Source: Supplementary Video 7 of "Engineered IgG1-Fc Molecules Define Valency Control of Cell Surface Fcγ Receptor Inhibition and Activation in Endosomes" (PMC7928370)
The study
The authors use engineered IgG1 Fc molecules carrying one (rFc), three (SIF1) or five (PentX) Fc domains to ask how the number of Fc domains affects the movement, internalisation and signalling of Fcγ receptors, the IgG receptors of human monocyte/macrophage-like THP-1 cells.

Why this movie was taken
It is part of the experiments on how receptors are arranged on the plasma membrane. Living THP-1 cells were given a 1:1 mixture of the same Fc molecule in two colours, AF488 (shown green) and DL594 (shown magenta), at 33 µg/ml each, a receptor-saturating dose. The colours differ only in dye. Left panel rFc, middle SIF1, right PentX. Imaging is two-colour TIRF, which shows fluorescence at and near the cell surface facing the coverslip. 50 frames, 0.220 s apart according to the caption, about 11 s in all. Scale bar (right panel) 5 µm.

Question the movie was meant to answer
How do the green and magenta spots move and sit relative to one another on the cell surface, and does this differ between the three Fc molecules?

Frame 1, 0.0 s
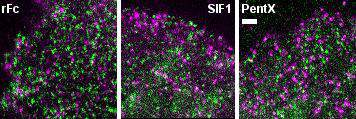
Fcγ receptors on these THP-1 cells are already carrying labelled Fc, scattered as many small spots over the coverslip-facing membrane of all three cells. From other work, THP-1 cells bear mainly FcγRI, which binds even single IgGs tightly, and FcγRIIa, which needs multivalent ligand to bind well. Bound receptors diffuse in the membrane, hindered by the cortical actin beneath. When a ligand gathers several receptors, Src-family kinases phosphorylate their ITAMs, Syk is recruited, and the complexes are often internalised.

rFc should occupy one receptor, whereas SIF1 and PentX could bridge several. At saturating dose, though, ligands compete for receptors, so many multivalent molecules may be held by fewer receptors than they could engage. Because the two labelled pools differ only in dye, receptor clusters that gather ligand at random should carry both AF488 and DL594; small, separate complexes should carry mostly one.

At this moment most spots on each membrane are dominated by one dye, intermingled with the other, with only occasional overlaps. In the PentX close-up, AF488 and DL594 spots often lie side by side without merging, arguing against large, well-mixed clusters. SIF1 looks hazier, perhaps from unresolved or fast-moving complexes. Some spots could be endosomes just beneath the membrane, and a single frame cannot show mobility.

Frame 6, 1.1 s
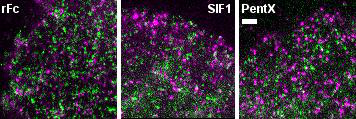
Over this first second some Fc–receptor complexes stay almost in place while much of the surrounding population reshuffles, so the membrane probably holds both confined and more mobile complexes. On the SIF1 cell, a DL594 spot and a neighbouring AF488 spot remain recognisable throughout. Each shifts by only a fraction of a micrometre and neither joins the other, less movement than expected of a freely diffusing receptor. Cortical actin fences, or the drag of several receptors bridged by one ligand, could hold them; so could residence in an endosome just under the membrane.

Between them the SIF1 haze flickers too fast to follow, from mobile complexes or simply photon noise. A few patches, at the cell margin and along a short interior streak, keep both dyes together, so mixed assemblies or membrane folds do occur here. About three-quarters of PentX spots still have a counterpart within a third of a micrometre after about a second, against a little over half on rFc, hinting that PentX complexes move less, although dim rFc spots are also easier to lose. No cell shows progressive clustering. AF488 signal falls by about a tenth on all three cells while DL594 holds steady; bleaching of one dye explains that better than ligand leaving the surface, which would take both.

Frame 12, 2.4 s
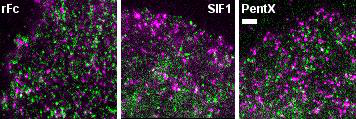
On the PentX cell, a few assemblies carry both dyes and barely move. At least three AF488/DL594 spots keep their places to within a few tenths of a micrometre, although their brightness and dye balance fluctuate and two are faint by 2.4 s. Chance overlaps between diffusing complexes should separate sooner, so each is probably one confined structure: several PentX–receptor complexes crosslinked or trapped by cortical actin, an endosome just beneath the membrane, or aggregated ligand stuck to the surface or glass.

This qualifies the first note: large-scale mixing is still absent, but stable mixed assemblies form a minority. Beside the uppermost one, an AF488 spot about 2 µm away stays separate, and two DL594 spots below it also hold position without merging. Confinement therefore seems not to require visible mixing.

SIF1's margin groups persist too. On rFc, only about half of the spots recur at the same place across this interval, against about three-quarters on PentX, consistent with faster movement but also with dimness. No cell shows net clustering; AF488 continues to dim on all three while DL594 does not, again as bleaching would.

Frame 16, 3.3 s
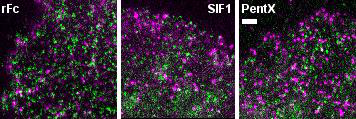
On the SIF1 cell, well-held and loosely held complexes share the same membrane. Near the cell interior a DL594 spot touches an AF488 neighbour throughout, and another such pair sits about 2 µm apart. Both pairs keep their spacing for almost a second without merging, so proximity alone is not enough for the complexes to coalesce. Each is probably separately corralled by the actin cortex, or by its own bridged receptors.

One DL594-rich group just inside the SIF1 margin looks looser: its compact patch becomes dimmer and more granular, while the outermost spots remain. A second DL594 patch further along the same margin stays compact and bright, so a focus change over the whole cell is unlikely; the first is probably a loose gathering of complexes and not one crosslinked raft, though local membrane height could contribute. The interior streak still carries both dyes, little changed.

PentX's uppermost mixed spot stays put, still flickering in dye balance. About two-thirds of rFc spots recur at the same place over this shorter interval, so many rFc complexes are held too, if less firmly than on PentX.

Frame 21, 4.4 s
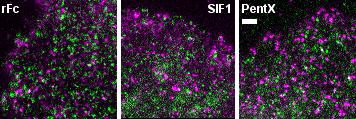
On the PentX cell, the mixed assemblies outlast the interval without growing, so they behave as small confined structures and not as seeds that recruit surrounding receptors. The uppermost mixed spot and a second one deeper in the cell stay within a few tenths of a micrometre throughout. A third, beside a DL594 spot, is elongated at first and is faint by 4.4 s.

Two compact DL594 groups also hold position through most of the interval, then weaken in the last frame or two. Loosening, movement out of the TIRF field, bleaching or noise could explain that, so I would not call it internalisation.

The rFc cell also keeps a small group at its margin containing both dyes, and in its interior one DL594 spot, about 13 µm from the edge, has not moved measurably. More than half of the other rFc spots recur in place, fewer than on PentX. Persistence is therefore not unique to multivalent ligand; a membrane fold or local actin could hold receptors at the margin, and the interior spot could be a trapped complex or ligand stuck to the glass. SIF1's margin group and a DL594-rich interior spot remain too.

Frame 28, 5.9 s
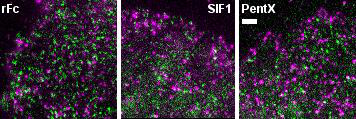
SIF1–receptor complexes in the cell interior hold their places beside one another without exchanging partners. A bright DL594 spot, an AF488 patch flanked by DL594 spots, and a compact AF488 spot form a row about 10 µm long that survives the whole interval, brightness flickering but order preserved. Freely diffusing receptors would have scrambled it, so each complex is probably confined, by cortical actin, bridged receptors or an endosome just beneath the membrane.

Not every complex persists: a DL594 spot close to the row fades between 4.6 and 5.3 s. On PentX, the uppermost mixed spot loses most of its DL594 signal between about 4.4 and 5.1 s while its AF488 signal remains, weaker, to 5.9 s. A single endosome sinking out of the TIRF field should dim in both dyes together, so this spot was probably two or more complexes, one of which left or bleached. Internalisation is unproven in either case.

Inside the SIF1 margin, AF488 and DL594 signals that lay side by side overlap in two spots by 5.9 s. Mixed assembly is possible, but a membrane fold or flicker could give the same picture. The rFc cell also keeps a mixed spot near its margin for most of the interval, again showing that multivalency is not required. No cell shows net clustering.

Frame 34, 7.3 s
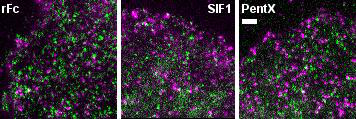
On the SIF1 cell, the two mixed spots inside the margin do not mature into a stable cluster. After 6.2 s both weaken. One regains strong AF488 and DL594 signal at nearly the same place at 6.8–7.0 s, then dims again, while the other becomes mainly DL594. This weakens the suggestion of new mixed assembly in the last note. Return to one place fits a single confined structure, such as an endosome or membrane fold rising and falling in the TIRF field, though noise contributes; the surrounding DL594 haze also brightens and dims.

The interior SIF1 row keeps its order and its ends: the large DL594 spot with a small mixed spot at its edge, the far DL594 spot and the compact AF488 spot all stay in place, flickering. The complexes are therefore still confined. The DL594 member of the pair followed since the first second behaves differently: it fades at about 6.2–6.4 s while its AF488 neighbour 2 µm away remains, so the two were held independently.

On PentX, the uppermost mixed spot is gone by 6.4 s and the AF488 spot beside it also fades by about 7.3 s. Bleaching or departure could explain both losses. Two mixed spots deeper in the cell persist, as does the rFc margin group, again without net clustering.

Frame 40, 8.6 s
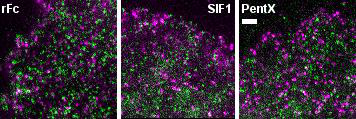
On the PentX cell, single-dye complexes stay confined as well as mixed ones, and neighbours still do not combine. A mixed spot about 11 µm from the margin keeps its place throughout, while the AF488 patch beside it weakens without joining it. Near the margin a small AF488 spot also barely moves. Deeper in, an elongated DL594 group becomes more compact from about 8.1 s and dimmer by 8.6 s, with an AF488 spot some 5 µm away that persists but fades. Contraction of one assembly or loss of some of its members could explain the compaction, as could noise. Local trapping by cortical actin, or several receptors held by each PentX, would explain such stability without a shared cluster.

Inside the SIF1 margin, the mixed spot brightens at 7.5 s, then changes balance: its AF488 signal stays strong to 8.6 s while the DL594 directly beneath it falls away, leaving DL594 only alongside. Two neighbouring complexes shifting relative to each other would explain this better than one structure rising and sinking. At the outermost SIF1 margin a DL594 spot becomes compact and brighter from about 8.1 s, from local gathering of ligand, its entry into view or the margin settling closer to the glass. The large interior DL594 spot holds place. The rFc margin group persists, and there is no clear internalisation.

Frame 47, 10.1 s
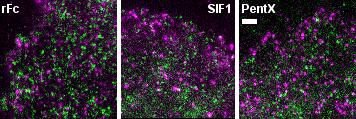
On the SIF1 cell, a DL594 assembly in the interior and the small mixed spot at its edge remain side by side, about 1.5 µm apart, without drifting apart or blending. This probably reflects two or more complexes held in one local trap, by cortical actin or bridged receptors, though an endosome beneath the membrane would fit too.

A neighbouring DL594 spot also holds position, then looks weaker and broader at 10.1 s, too late to separate loosening from a focus change or flicker. Inside the SIF1 margin, AF488 and DL594 overlap again in the mixed area at 8.8–9.0 s and then dim, without building a cluster.

The clearest gains are at cell margins. SIF1's compact outer DL594 spot stays bright, and the rFc margin group brightens in both dyes although AF488 is otherwise bleaching. Because rFc should not bridge receptors, crosslinking is an unlikely cause there; the margin membrane moving closer to the glass, or receptors collecting in a fold, fits better. PentX's margin group persists, and its deep DL594 group only flickers. Away from these margin spots, no cell shows progressive clustering, and none shows clear internalisation.

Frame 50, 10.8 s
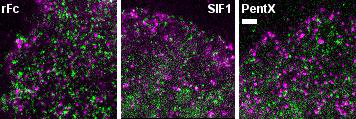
In the SIF1 cell interior, the paired DL594 and mixed spots do not fade together. The larger DL594 member is compact until 10.3 s, then becomes dim and diffuse, while the mixed spot at its edge stays in place. They are therefore probably neighbouring complexes in one confined area, not a single crosslinked unit, though bleaching, vertical movement or noise could also dim one member over these two frames. Smaller spots now appear between this pair and the next DL594 spot. The other DL594 spot that looked broad at 10.1 s is compact again by 10.3–10.6 s, so that change was flicker.

The rFc margin group ends brighter in DL594 than it began, by about a quarter, and the SIF1 outer-margin DL594 spot also stays bright: local gains at the edge, best explained by membrane height or retention, with no clustering spreading into the cell. The deep DL594 group on PentX persists, and the still DL594 spot in the rFc interior has held one position throughout.

Over about 11 s, all three cells keep mostly intermingled but separate single-dye complexes, with a few mixed assemblies. Spots recur in place most often on PentX, whereas SIF1 lies close to rFc, so confinement is clearest with five Fc domains; tracking of more cells would be needed to compare mobility.

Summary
Fcγ receptors on THP-1 cells hold labelled Fc at the coverslip-facing membrane. rFc should engage one receptor, while SIF1 and PentX could bridge several; in other work, clustering starts ITAM–Syk signalling (PMC4789268) and hexameric Fc is taken up by macrophages within 30 min (PMC5719016), far longer than this movie. All three cells already carried scattered, mostly single-dye complexes at 0 s, and this arrangement lasted to 10.8 s. Part of the population reshuffled while part stayed within a few tenths of a micrometre: two deep mixed PentX spots almost throughout, a SIF1 interior row whose ends stayed to the end, and on rFc a margin group and one interior DL594 spot. Cortical actin, bridged receptors or endosomes just beneath the membrane probably confine them. Other spots were lost: the uppermost PentX mixed spot lost DL594 by about 5 s and AF488 by 6.4 s. AF488 fell by about a fifth on all three cells and DL594 by 5–11%, mainly bleaching. Local gains occurred only at margins (rFc group, SIF1 outer spot); neither spreading clusters nor clear internalisation was visible.

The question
Partly answered. With all three ligands, AF488 and DL594 complexes intermingle but mostly stay separate. About 27% of DL594 spots on rFc, 31% on SIF1 and 23% on PentX had an AF488 spot within 0.5 µm, against 8–10% by chance, and video compression inflates the overlap. Mixing therefore does not rise with Fc number, and large, randomly mixed clusters are unlikely. Separate dyes do not exclude several receptors beneath one multivalent ligand, because each ligand molecule carries one dye type. Position holding does differ: after 1.1 s, 70–76% of PentX spots recurred within a third of a micrometre, against 58–60% on rFc and 56–66% on SIF1; after 4.4 s, 56–58%, 41–44% and 40–48%. PentX complexes thus seem slower, with SIF1 close to rFc here. In the study's separate movies of AF488 ligands with Syk-mScarlet, the rFc pattern also changed fastest, but SIF1 resembled PentX. One noisy cell per ligand cannot settle the order, brightness affects matching, and any delay between colour exposures would separate moving mixed complexes.

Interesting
First, the margin is DL594-rich relative to the interior on SIF1 and PentX, and weakly on rFc, although the dyes should be interchangeable. Because it is not confined to one ligand, an optical cause is likely: the deeper 594 evanescent field reaching raised margin membrane. Uneven illumination could contribute. I am fairly sure of the pattern, less of its cause; swapping dyes, adding a membrane marker and checking illumination would test it.

Second, rFc has a persistent margin group whose DL594 signal grows by about a quarter, plus a still interior spot, so a ligand expected to bind one receptor does not prevent local retention. A membrane fold, adhesion-associated actin or stuck ligand could hold it. Confidence is moderate; image F-actin, disrupt it with latrunculin, and include receptor-blocked cells.

Third, one site inside the SIF1 margin carries AF488 from the start and overlaps DL594 intermittently (5.9, 6.8–7.0, 7.5 and 8.8–9.0 s), with AF488 dominating between 7.9 and 8.6 s. This could be neighbouring complexes jostling in one trap, or an undulating membrane. Confidence is low given the noise; simultaneous TIRF and widefield imaging with membrane and endosome markers would distinguish them.

